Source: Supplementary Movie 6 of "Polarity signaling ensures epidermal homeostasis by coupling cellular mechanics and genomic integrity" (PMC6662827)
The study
The authors ask what the polarity protein Par3 does in the mouse epidermis, using skin and primary keratinocytes (isolated from newborn mice) with or without Par3, and drugs that act on Rho or myosin.

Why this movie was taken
It is one of six matching films of control and Par3-knockout keratinocytes given vehicle (DMSO), Calyculin A or CN03. This one shows Par3-knockout cells treated with CN03, a peptide that activates Rho; according to the methods, 0.5 µg/ml was added 1 h before imaging. Cells had been switched to high calcium for 24 h so that they formed cell-cell contacts. They express H2B-GFP, a fluorescent histone that labels chromatin, shown in gray; cell outlines are not labelled. Single panel, widefield fluorescence, 20x objective, live at 37 °C. One frame every 10 min, printed clock 0 to 590 min, 60 frames. Scale bar 50 µm.

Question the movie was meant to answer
How do nuclei and chromatin behave over time, especially in any cells that divide, when keratinocytes lacking Par3 are given a Rho activator?

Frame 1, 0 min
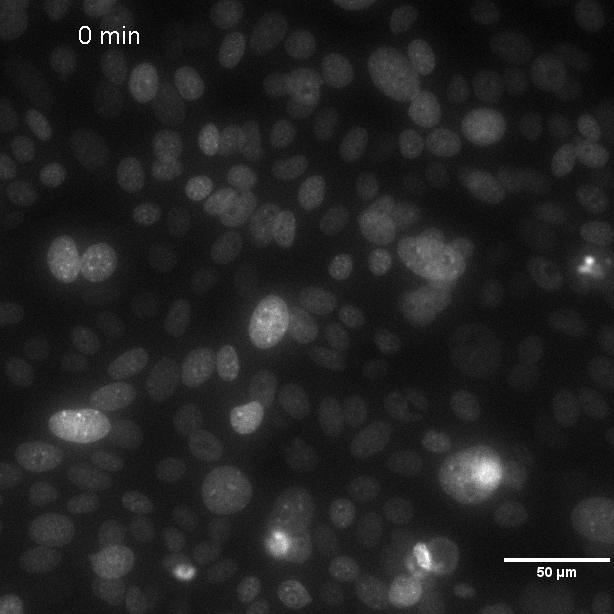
These are mouse keratinocytes lacking Par3, a cortical scaffold that helps organise polarity, junctions and actomyosin. Rho is a main driver of that actomyosin: through ROCK and formins it tenses the cortex, lets a cell round up for mitosis so the spindle has room, and later builds the cytokinetic ring. CN03 locks Rho in its active state by deamidating a glutamine needed for GTP hydrolysis, so the experiment asks how Par3-deficient cells divide when Rho is pushed on. H2B-GFP reports chromatin only; rounding, junctions and tension must be inferred from the nuclei.

One hour into CN03, nearly all cells are in interphase, with smooth oval nuclei and finely speckled, decondensed chromatin. The cells are crowded and many nuclei overlap, as expected if high calcium has begun to drive stratification. Most nuclei are about 13–20 µm long, but several reach 25–30 µm, perhaps polyploid or flattened, differentiating cells. Closely paired nuclei could be sisters or belong to one binucleate cell. Brightness differs widely, probably mostly through reporter expression and focus, so it cannot be read as DNA content. A few compact, intense bodies hold condensed chromatin: the bar-like one against a rounder nucleus could be a metaphase plate or a dying cell's remnant, which only later frames can separate.

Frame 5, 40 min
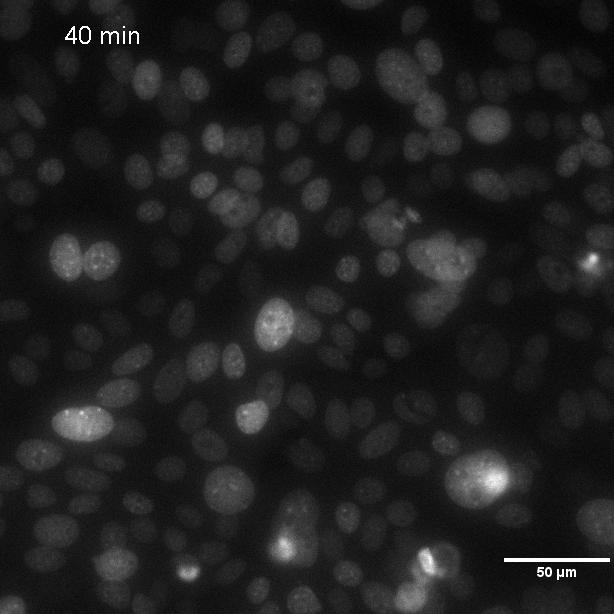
One Par3-deficient cell has entered mitosis, so pushing Rho on has not blocked chromosome condensation here. Beside the large nuclear cluster in the upper centre-right, a dim nucleus that was smooth at 0 min looked slightly coarser by 30 min, as in prophase, and by 40 min has become two short, dense chromatin clumps about 8 µm apart. The clumps do not lie parallel and no plate came before them, so they are probably chromosomes still gathering after envelope breakdown, not sister sets in anaphase, although a very brief plate could hide in the 10-min gap. Whether active Rho has rounded this cell cannot be told from chromatin alone.

The bar-like condensed body beside the round nucleus persists without splitting. That weakens the metaphase reading and favours pyknotic chromatin, although a mitotic arrest remains possible. The other intense bodies also persist, and most nuclei keep their size and speckled texture, showing no widespread condensation or collapse after this extra exposure to CN03.

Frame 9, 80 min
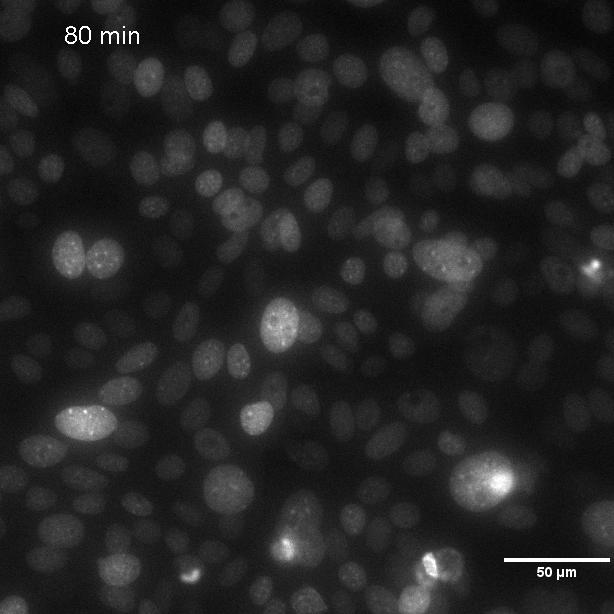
The dividing Par3-deficient cell has aligned and separated its chromosomes and is rebuilding interphase nuclei, so Rho activation still permits a complete segregation. The scattered clumps had formed one compact bar at 50 min, then two condensed sets about 20 µm apart at 60 min, which places anaphase within that 10-min gap and only about 20 min after clear condensation. By 80 min the outer set has become a small, rounded, dim nucleus, as expected when chromatin decondenses and the envelope reforms. Its sister lies against overlapping nuclei and cannot be followed securely.

Such wide separation suggests spindle elongation and movement apart of the daughters, consistent with a working Rho-driven cleavage furrow, but without outlines a binucleate result remains possible.

The bar-like body beside the round nucleus still has not split, further favouring dying chromatin. Most other nuclei remain in interphase.

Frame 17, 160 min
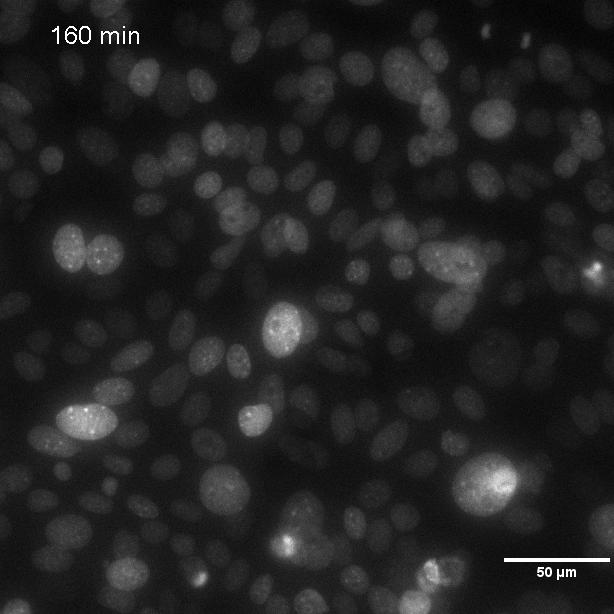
Two more Par3-deficient cells have divided their chromosomes, so Rho activation by CN03 still allows repeated, normally ordered mitoses in this sheet. At lower left, a dim interphase nucleus had become clumped, condensing chromatin by 130 min and a plate by 140 min. Two compact sets lay about 19 µm apart at 150 min, and by 160 min they have become small, rounded nuclei about 24 µm apart. Passing from condensation to separation within about 20 min argues against a long spindle-checkpoint delay in this cell. The continued parting suggests that the daughters are moving apart, as expected if a furrow has formed.

At upper right, another dim nucleus turned granular at 130 min, condensed into ragged chromosomes at 140 min and formed a plate at 150 min; two facing bars now stand about 19 µm apart, in late anaphase or telophase, about 30 min after prophase. Neither division shows obvious lagging chromatin at this resolution; cytokinesis remains unconfirmed.

The bar-like body still has not split and since about 130 min has grown dimmer and more diffuse, making a normal metaphase very unlikely. Most other nuclei remain in interphase.

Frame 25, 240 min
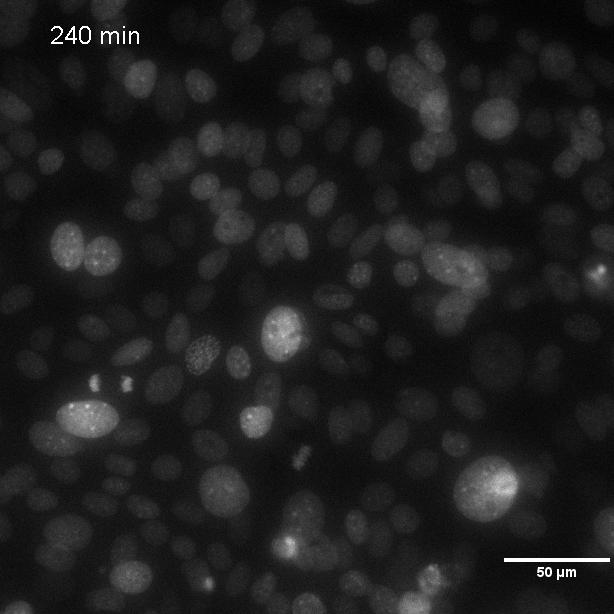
Individual Par3-deficient cells keep entering and completing chromosome segregation on their own schedules, so CN03 has neither synchronised nor arrested them. Beside the brightest oval nucleus at lower left, a neighbour still looked interphase at 210 min, formed a plate by 230 min and by 240 min has two chromatin sets about 15 µm apart. Such quick alignment and release suggest that its spindle satisfied the checkpoint without long delay. Near the upper centre, another cell had a plate at 190 min, separated sets at 200 min and small, decondensing nuclei by 240 min.

Two more cells now show earlier stages: one oval nucleus has turned coarsely granular and thread-like, as in prophase, and below the centre a plate has persisted since 230 min.

The daughter nuclei of both earlier divisions have enlarged and remain over 20 µm apart, favouring completed cytokinesis, though unlabelled outlines leave this unproven. The round nucleus beside the bar-like body has largely faded, consistent with death or loss of focus.

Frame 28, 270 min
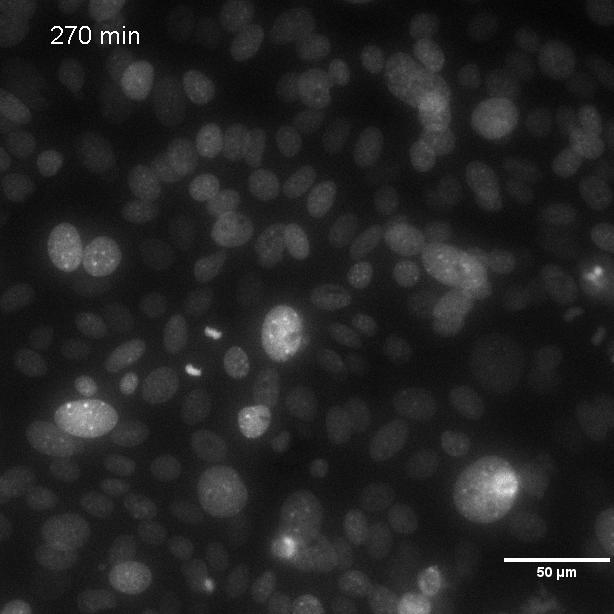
Par3-deficient cells under CN03 are moving through mitosis quickly, and this interval catches one nearly whole. The prophase nucleus had lost its smooth outline by 250 min, leaving clustered chromosomes as expected once the envelope breaks down. They lined up in a plate about 14 µm long by 260 min and stand as two compact sets about 20 µm apart at 270 min. Prophase to anaphase thus took about 30 min, so its spindle probably attached and satisfied the checkpoint promptly. A dim, granular nucleus near the right edge followed nearly the same course, and its sets are now about 15 µm apart.

The plate below the centre loosened or tilted at 250 min, split by 260 min, and has formed two small, decondensing nuclei. The lower-left pair has also rounded up, about 20 µm apart. No lagging chromatin is evident, but fine bridges could be missed. Active Rho is compatible with ordered segregation here; whether it corrects a Par3-loss defect needs the matching films.

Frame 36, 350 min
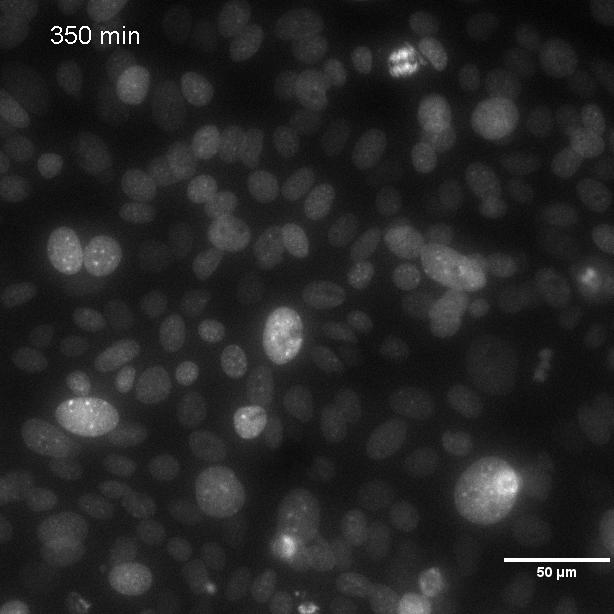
One of the unusually large Par3-deficient nuclei is now dividing, so at least this one belonged to a cycling cell, and its chromosomes did not gather as one group. At upper right a nucleus at least 30 µm long turned granular by 280 min. At 290 min its chromatin stood in two masses about 19 µm apart, which merged by 300 min and formed a plate about 20 µm long by 310 min, against about 14 µm in the earlier cell. Extra spindle poles that later drew together would explain this, and so would two genomes in one cell. The plate held through 340 min, and at 350 min two uneven sets stand about 6 µm apart, in early anaphase, with a tuft of chromatin left to one side. Granular chromatin to anaphase took about 70 min, compared with 30 min earlier. Polyploidy would fit, although DNA content is unmeasured.

At the lower edge, a second large, dim nucleus made an irregular, many-armed chromatin mass from 260 to 290 min instead of a straight plate, then split at 300 min into sets of which one is itself V-shaped, as a spindle with three poles would produce. The field edge hides part of it. Near the right edge, two touching nuclei condensed together at 340 min and now share one plate, so they almost certainly belonged to one binucleate cell.

In the nuclear cluster right of centre, ragged chromatin at 300–310 min separated by 320 min. At the lower edge below the centre, one nucleus shrank into a compact body and shed a fragment by 330 min, probably by apoptosis.

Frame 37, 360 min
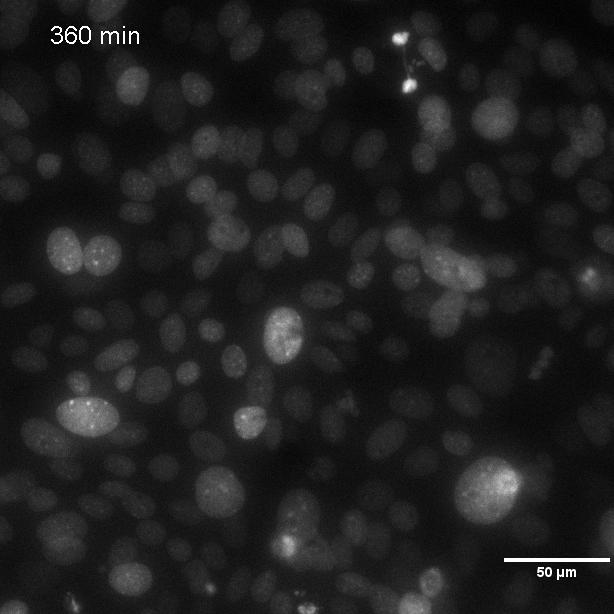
The large Par3-deficient cell has pulled its chromosomes apart but not cleanly, giving the clearest segregation error among the divisions followed here. Its two sets moved from about 6 to 22–23 µm apart in 10 min and compacted, yet a thin H2B-positive thread still joins them and small chromatin pieces lie beside it between the poles. This is a chromatin bridge with stray chromosomes, some of which already lay outside the sets at 350 min and may never have joined the plate. The spindle can therefore elongate strongly, while some chromatids stay entangled, fused or attached to both poles. In cancer cells, wrong attachments of this kind arise when a spindle with several poles draws together into two (PMC2719800); that would fit the two chromatin masses seen at 290 min, but poles are not labelled here. Stray pieces could later form micronuclei, and a bridge can delay abscission. One cell cannot assign the error to Par3 loss or CN03.

The shared plate of the binucleate cell near the right edge is straighter and still unsplit. Below and right of centre, a dim interphase nucleus has become ragged, condensed chromatin, probably another mitotic entry. At the lower-left edge, a shrunken nucleus has condensed further into dense, uneven filaments, probably in a dying cell.

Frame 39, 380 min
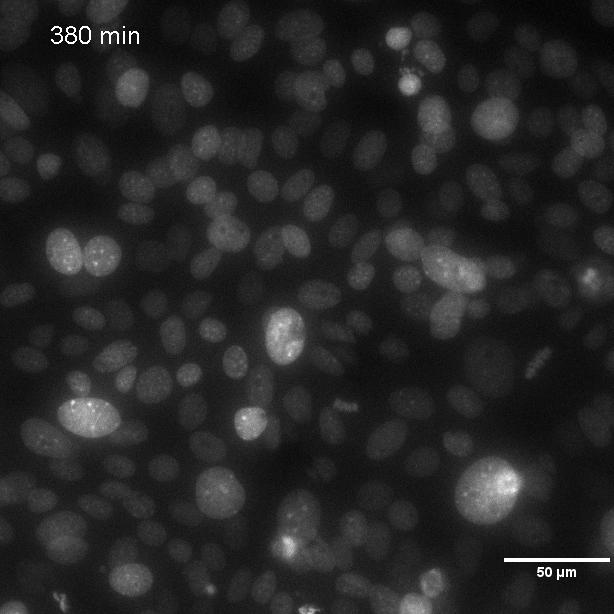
The large Par3-deficient cell is leaving mitosis despite its segregation error. Its two chromatin sets have stopped moving apart, still about 22 µm between centres, and by 380 min have swollen into round, dimmer nuclei about 11–12 µm wide, as expected when chromatin decondenses and envelopes reform. The thread between them still ran most of the way at 370 min; at 380 min a faint tail from one daughter points toward the fragments beside the other, but a continuous link can no longer be followed. The bridge may have broken, or thinned below detection, so abscission is unproven. Small H2B-positive fragments remain outside the main nuclei, mostly clustered beside the lower daughter. They were probably left behind at anaphase and could become micronuclei, leaving the daughters with unequal genomes.

Below and right of centre, ragged chromosomes have congressed into a plate about 12 µm long within 20 min, so that spindle is aligning chromosomes promptly. The binucleate cell's plate near the right edge has tightened to about 17 µm but not split, probably still awaiting checkpoint release. At the lower-left edge, the collapsing nucleus now consists of dense, branching strands with no smooth outline, further favouring death over mitosis.

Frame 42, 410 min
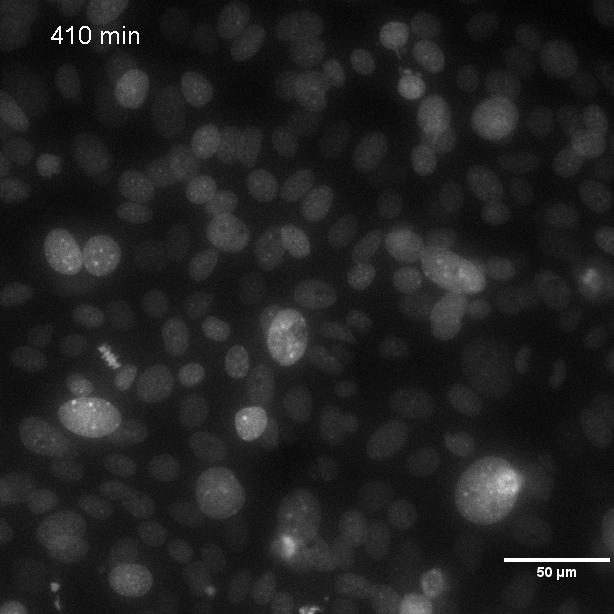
Three Par3-deficient cells now show ordered mitosis, so the segregation error in the large cell is not a general outcome of CN03 here. At left, a granular nucleus lost its smooth outline by 390 min, and its chromosomes congressed into a plate about 13 µm long by 410 min. That plate lies roughly across the former nucleus's long axis, so the spindle probably runs along it, as in many cells that divide along their length.

Near the right edge, the binucleate cell's chromatin was horseshoe-shaped at 390 min, either a plate seen face-on or sets starting to part, and had split by 400 min, 50–60 min after its two nuclei condensed. Its curved sets are now about 18 µm apart with no visible bridge, so two nuclei can be pooled on one spindle and shared between two daughters. The wait was longer than the usual 20–30 min, which doubled chromosomes could explain. The central plate had separated by 390 min and has become two small, decondensing nuclei.

The large cell's daughters have swollen and lie about 26 µm apart. A thin H2B-positive tail still points from one toward the fragments beside the other, so the bridge has not fully resolved. The collapsed nucleus at the lower-left edge has broken into a round, dense body and a separate strand, as in apoptotic fragmentation.

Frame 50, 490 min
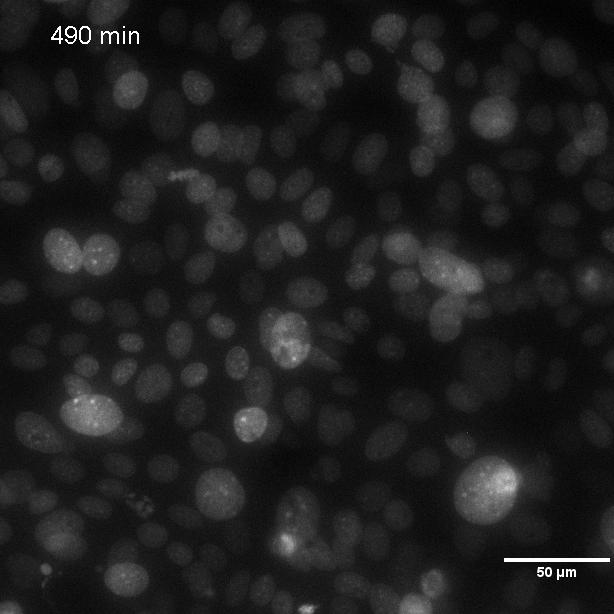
Par3-deficient cells keep starting and finishing mitosis late into CN03 exposure. The left-hand plate separated by 420 min into sets about 19 µm apart, perpendicular to the plate. They had formed two small nuclei by 440 min and are now about 24 µm apart, as expected for separated daughters. The curved sets near the right edge have also rounded into two interphase-like nuclei, so the binucleate cell has given single, smooth nuclei on each side.

Near the upper-left cluster, chromatin that was finely granular at 460 min became ragged at 470 min and a plate by 480 min. By 490 min the plate had turned about 30° without splitting, so its spindle is probably still rotating. Par3 helps orient spindles in mouse epidermis, but metaphase spindles often rock in normal cells too.

At lower left, a small nucleus has grown coarsely lumpy since about 450 min and has now broken into several smooth, round clumps without ever gathering toward a plate. That slow course, against 10–20 min in the dividing cells, suggests chromatin fragmentation in a dying cell, though an arrested prometaphase is not excluded.

The large cell's daughters have re-expanded to about 17 µm, with pointed tips facing each other, probably envelope-wrapped bridge remnants. The fragments are no longer separate, so they may have been absorbed or hidden; micronuclei are unconfirmed.

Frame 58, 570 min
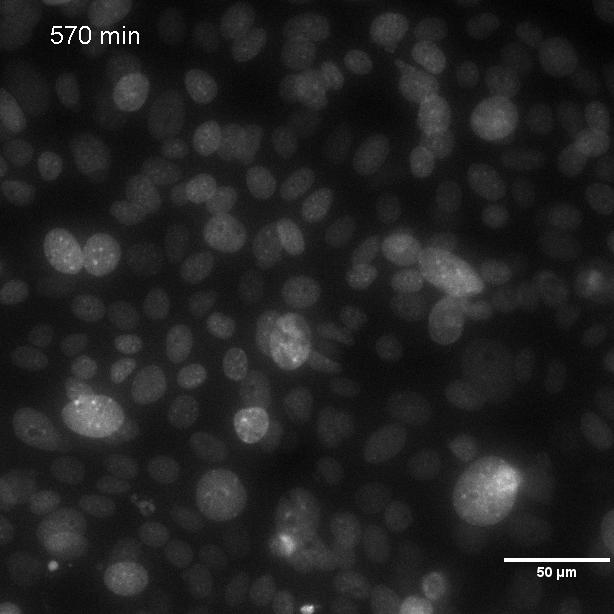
The Par3-deficient cell near the upper-left cluster completed chromosome segregation soon after its plate turned. Its chromatin split by 500 min into two sets about 21 µm apart, roughly perpendicular to the final plate, so the turn probably set the division axis. The sets had lost their compact form by 520–530 min and are now small, smooth nuclei still about 22 µm apart, consistent with cytokinesis and no obvious bridge.

The clumped chromatin at lower left has neither congressed nor split in 80 min, whereas other cells aligned within about 20 min, and its round clumps stay in nearly the same places. That further favours a dead or dying cell with a fragmented nucleus, although a prolonged mitotic arrest cannot be formally excluded. The dense body left by the collapsed nucleus at the lower-left edge also persists, so its debris has not been cleared.

The large cell's daughters keep their pointed tips facing each other, so the bridge left a lasting mark on nuclear shape. No new plates are evident, but in so few cells this need not mean that entry has slowed.

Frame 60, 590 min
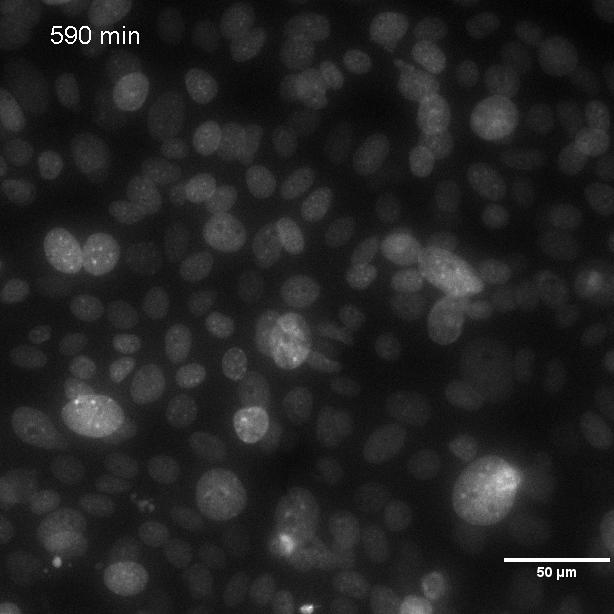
No Par3-deficient cell clearly enters mitosis in these last frames, and one small nucleus is changing ambiguously. At left, a dim nucleus still smooth and oval at 570 min has shrunk slightly by 590 min and gathered into a few coarse clumps. In the cells that divided here, prophase chromatin first became finely granular across a nucleus of nearly unchanged size, whereas the nucleus that fragmented at lower left began with coarse lumps. The change therefore looks more like early chromatin collapse than mitotic entry, but the movie ends before either is proved.

The clumped chromatin at lower left has now gone about 100 min without aligning or separating and is, if anything, fainter, which favours a fragmented, dying nucleus over a living cell held by the spindle checkpoint. The large cell's daughters still point toward each other, so their nuclear shape has not recovered more than 200 min after the bridge formed.

Most other nuclei stay in interphase. Ten hours of CN03 thus leave most followed divisions orderly, with a bridge in one large cell, an irregular many-armed plate in another, and a few nuclei that collapsed; whether Rho activation rescues a Par3-loss defect needs the matching films.

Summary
Mouse keratinocytes lacking Par3, pushed toward higher Rho activity by CN03, kept a mostly interphase sheet while individual cells divided at different times. Rho normally tenses the cortex for mitotic rounding and drives the cleavage ring, but H2B-GFP reports only the chromatin those processes surround. The first division reached a plate at 50 min and separated by 60 min; others followed around 150–160, 200, 240–270, 300–320, 350, 390–420 and 500 min. In typical cells, smooth nuclei became granular, aligned chromosomes within about 20 min, parted to roughly 20 µm and re-formed round nuclei within 20–40 min. One cell with a nucleus at least 30 µm long was slower: granular at 280 min, two chromatin masses at 290 min, one long plate from 310 to 340 min, then anaphase at 350 min with a bridge and fragments at 360 min. Its daughters kept pointed tips at 590 min. A binucleate cell pooled both nuclei on one plate (340–390 min) and split cleanly by 400 min. Three nuclei collapsed or fragmented during the film (by 330 min, 330–410 min and 450–490 min), and a few bodies condensed from the start never divided; these were probably dying cells.

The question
The movie answers partly. With Rho activated, Par3-deficient keratinocytes mostly keep smooth interphase nuclei, enter mitosis asynchronously, segregate chromosomes and rebuild daughter nuclei; orderly examples are at 150–160, 250–270, 390–420 and 480–530 min. Of 15 divisions seen, one showed a clear error, a bridge with stray chromatin (350–380 min, tail still visible at 410 min), and one, cut by the lower edge, formed a many-armed plate (260–290 min) and a V-shaped set at 300 min. Small lagging pieces could be missed at this magnification and 10-min interval. Cytokinesis, cortical tension and Rho activity are not visible. Nor can this film say whether CN03 corrects, causes or leaves unchanged any Par3-loss defect. The matching film of control cells with CN03 also contains a three-armed plate, so that feature is not peculiar to Par3 loss; counts across all six films are needed.

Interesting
The irregular divisions came from large nuclei, which suggests polyploidy with extra spindle poles. The bridge, the two masses and the many-armed plate are certain; polyploidy is only plausible. In other tetraploid cells, constitutively active RhoA raised multipolar mitosis from 15% to 35% (PMC3208627), so CN03 itself might hinder the gathering of extra poles. DNA content, centrosome and kinetochore labels, compared with and without CN03, would test this.

The right-edge pair shows that binucleate cells exist here and can divide, as most binucleate human N/TERT-1 keratinocytes do (PMC3208627). Each daughter should then hold doubled DNA in one nucleus, a possible origin of the large nuclei, which is a guess. Two bright nuclei at left, pressed together about 16 µm between centres from 0 to 590 min, may be another such cell that did not divide; a membrane label would decide.

The bright central nucleus gained a dark, chromatin-poor band at one edge by about 240 min, which later spread across it. Over the same time a dim neighbouring nucleus slid behind it, vanishing from that side by about 320 min, and a similar dim nucleus appeared on the opposite side from about 400 min, which gives the lobed look at 590 min. A neighbour squeezing past and indenting it is the likeliest cause, though early death is possible and the two dim nuclei may not be the same. Confocal stacks with lamin and membrane labels would show this.

